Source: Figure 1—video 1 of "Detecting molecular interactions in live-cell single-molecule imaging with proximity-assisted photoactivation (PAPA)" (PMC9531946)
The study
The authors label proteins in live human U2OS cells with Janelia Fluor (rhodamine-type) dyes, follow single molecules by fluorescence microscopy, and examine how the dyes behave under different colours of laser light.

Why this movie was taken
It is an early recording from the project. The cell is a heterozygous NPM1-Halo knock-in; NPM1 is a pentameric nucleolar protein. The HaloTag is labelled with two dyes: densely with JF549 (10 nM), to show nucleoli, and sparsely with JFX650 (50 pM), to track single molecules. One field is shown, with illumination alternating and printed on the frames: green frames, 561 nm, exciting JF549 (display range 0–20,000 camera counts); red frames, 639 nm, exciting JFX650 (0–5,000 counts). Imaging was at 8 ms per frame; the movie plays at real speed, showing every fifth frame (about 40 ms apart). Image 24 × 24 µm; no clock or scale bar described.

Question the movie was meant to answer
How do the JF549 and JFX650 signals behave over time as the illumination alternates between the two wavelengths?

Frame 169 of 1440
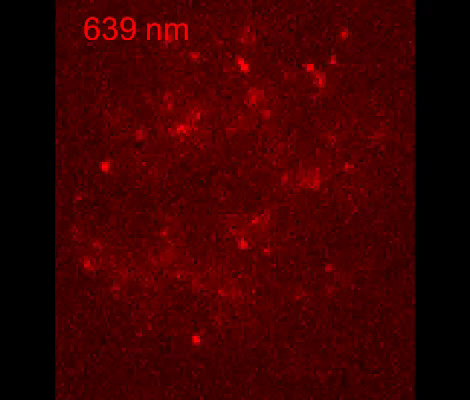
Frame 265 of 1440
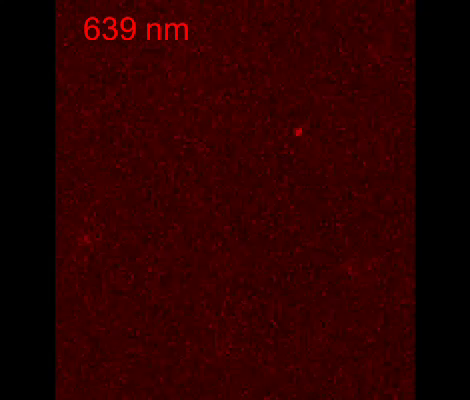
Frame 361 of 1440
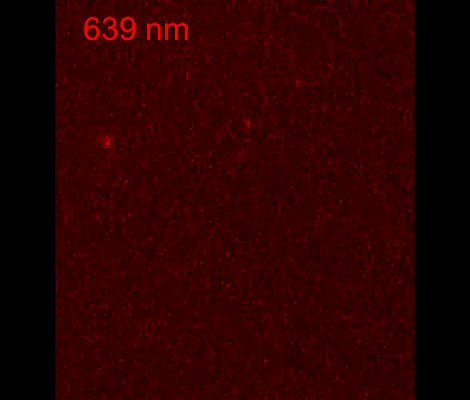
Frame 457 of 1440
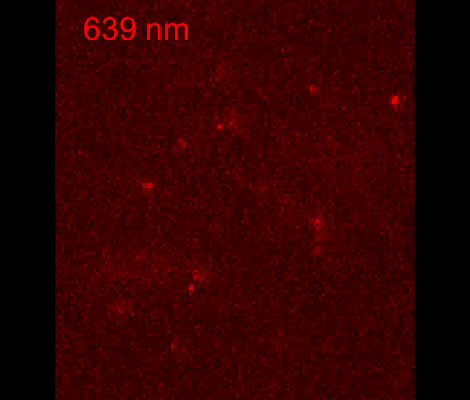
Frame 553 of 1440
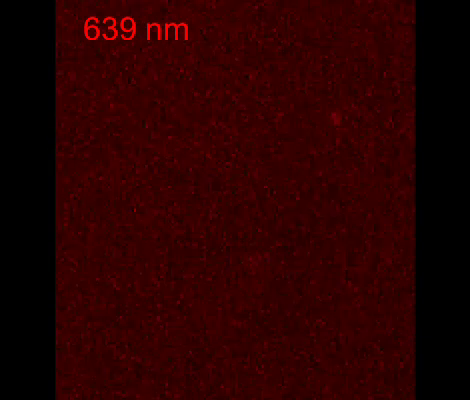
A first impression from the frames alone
Dark JFX650 labels on NPM1 return as a group after every 561 nm period. Seen: JFX650 under 639 nm falls to a few spots or none. A group of emitters is then present in the first sample after each of nine 561 nm periods, including after empty stretches (for example 822-863 before 904, and 1273 before 1321). Nothing comparable appears during longer continuous 639 nm stretches. Known: rhodamine dyes enter long-lived dark states. JFX650 is a far-red dye and is not expected to be the main absorber at 561 nm, so a wavelength meant only to image JF549 is changing the other dye. Inference: 561 nm light reactivates dark JFX650, either directly or through excited JF549 nearby. The background does not predict this.

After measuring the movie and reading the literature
Green light wakes dark red dye molecules
In one cell, red-dye molecules that had gone dark reappeared after nine of nine periods of green light; the source paper announces, names and explains this effect with controls, and uses this movie as its first example.

NPM1 in this cell carries abundant JF549 and sparse JFX650. Under 639 nm light JFX650 goes dark. The first reader saw red emitters back after each 561 nm period and inferred that 561 nm light revives dark JFX650, directly or through JF549.

First, what the movie lacks. It has no cell with one dye only and no dark pause, so it cannot show the cause. The paper has those controls, though its no-light gap is only about 75 ms, shorter than the green periods here.

The observation is right. Nuclear spots rose after nine of nine testable green periods in this one cell, from 12.9 to 40 at the first and from about 0.5 to 5 at the last (p = 0.002), and nine of nine at four other thresholds. Sham breaks in continuous red light changed counts by +1.1 at most. Single samples in red light reach six spots, so the weakest returns are clear only as averages.

Two measurements went against a clean reading. The diffuse red level outside the nucleus also jumps by 5-7 grey levels after green light, nine of nine times, and nucleoli glow slightly; something diffuse, perhaps compression or residual emission, is present, and I rely on discrete spots, which do not rise consistently outside the nucleus. And if spontaneous recovery continued while the red laser was off, it could supply a sizeable part of the first, second and last returns. The observed gain still exceeded that estimate in nine of nine, by 1.4- to 14-fold, with rough fits.

The effect repeats in both other movies: four times larger when rapamycin joins the labelled proteins (14 against 15 fields), and after ten of ten green pulses in the two-component movie.

The paper's figures settle the main cause. JFX650 alone shows no step at green pulses and JF549 alone stays near zero. On immobilized molecules, green light with JF549 reactivates 16.4%, no light 2.8%, green without JF549 2.9%. Separating the tags leaves about 15% of the rate, and free JF549 can also act, so some returns may not need a shared pentamer. The indirect branch of the reader's inference is supported; direct 561 nm action is not supported as the main cause. The transfer mechanism is untested here.

None of this is new. The paper is named for the effect and calls this movie its 'initial observation'. The three kinds of control the reader asked for are published there, and a later paper applies the method.

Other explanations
1. Spontaneous recovery while 639 nm is off. For: no dark pause in the movie; assuming the recovery rate seen under 639 nm continues, predicted gains are 16.1, 5.7, 2.1, 0.9, 0.8, 0.9, 2.3, 0.2, 3.3 spots, a sizeable share of the gains at the first, second and last periods. Against: observed four-sample gains (27.1, 14.3, 8.8, 7.1, 5.0, 4.6, 5.3, 3.4, 4.5) exceed prediction in 9 of 9, by 1.4- to 14-fold; the prediction is too high for the first two, where the baseline is still falling, and the last two decay fits are unreliable. Paper: 2.8% vs 16.4%. As main cause about 3%; as a minor contribution likely.
2. Direct 561 nm action on JFX650. Against: no step without JF549. About 1%.
3. Far-red photoproduct of JF549. Against: JF549-only cells stay near zero. Under 1%.
4. Residual JF549 emission, camera lag or video compression. For: the diffuse steps outside the nucleus and over nucleoli. JF549 bleed-through under green light is real and diffuse (Appendix 1 figure 1). Against: the returns counted are discrete spots in the nucleus; the nucleolar excess falls about tenfold while JF549 nucleolar signal only halves (205 to about 100 by cycle 8). It may explain the diffuse step, not the spots. Under 1%.
5. Fresh molecules diffusing into focus. Not excluded by this movie alone, since sham points have no 639-off interval; immobilized H2B molecules behave the same way. Under 1%.

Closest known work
PMC9531946 (source), opened: same movie, effect and explanation; nothing is left as new.
PMC11723585, opened in passages: uses PAPA with JFX549 and JFX650 on RAR and RXR; same effect, applied to other proteins.
Bates, Blosser and Zhuang 2005, not opened (not found), known only through the source: one cyanine dye reactivates another; differs in dye class, shorter range (2 nm or less), and need for thiol and an oxygen-scavenging system.

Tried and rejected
'Nucleoli leave no ghost', stated in my first draft, is withdrawn: diffuse nucleolar and outside signals do step up in the first red samples. Random bursts: not supported by sham breaks. Threshold choice: 9 of 9 at all five thresholds. Proportionality to JF549: returns fall faster than JF549, which fits depletion of dark JFX650 but cannot be separated from its bleaching. Figure 4 video 405 nm panels have a floor of about 30 detections before each pulse, so only their rise is meaningful.

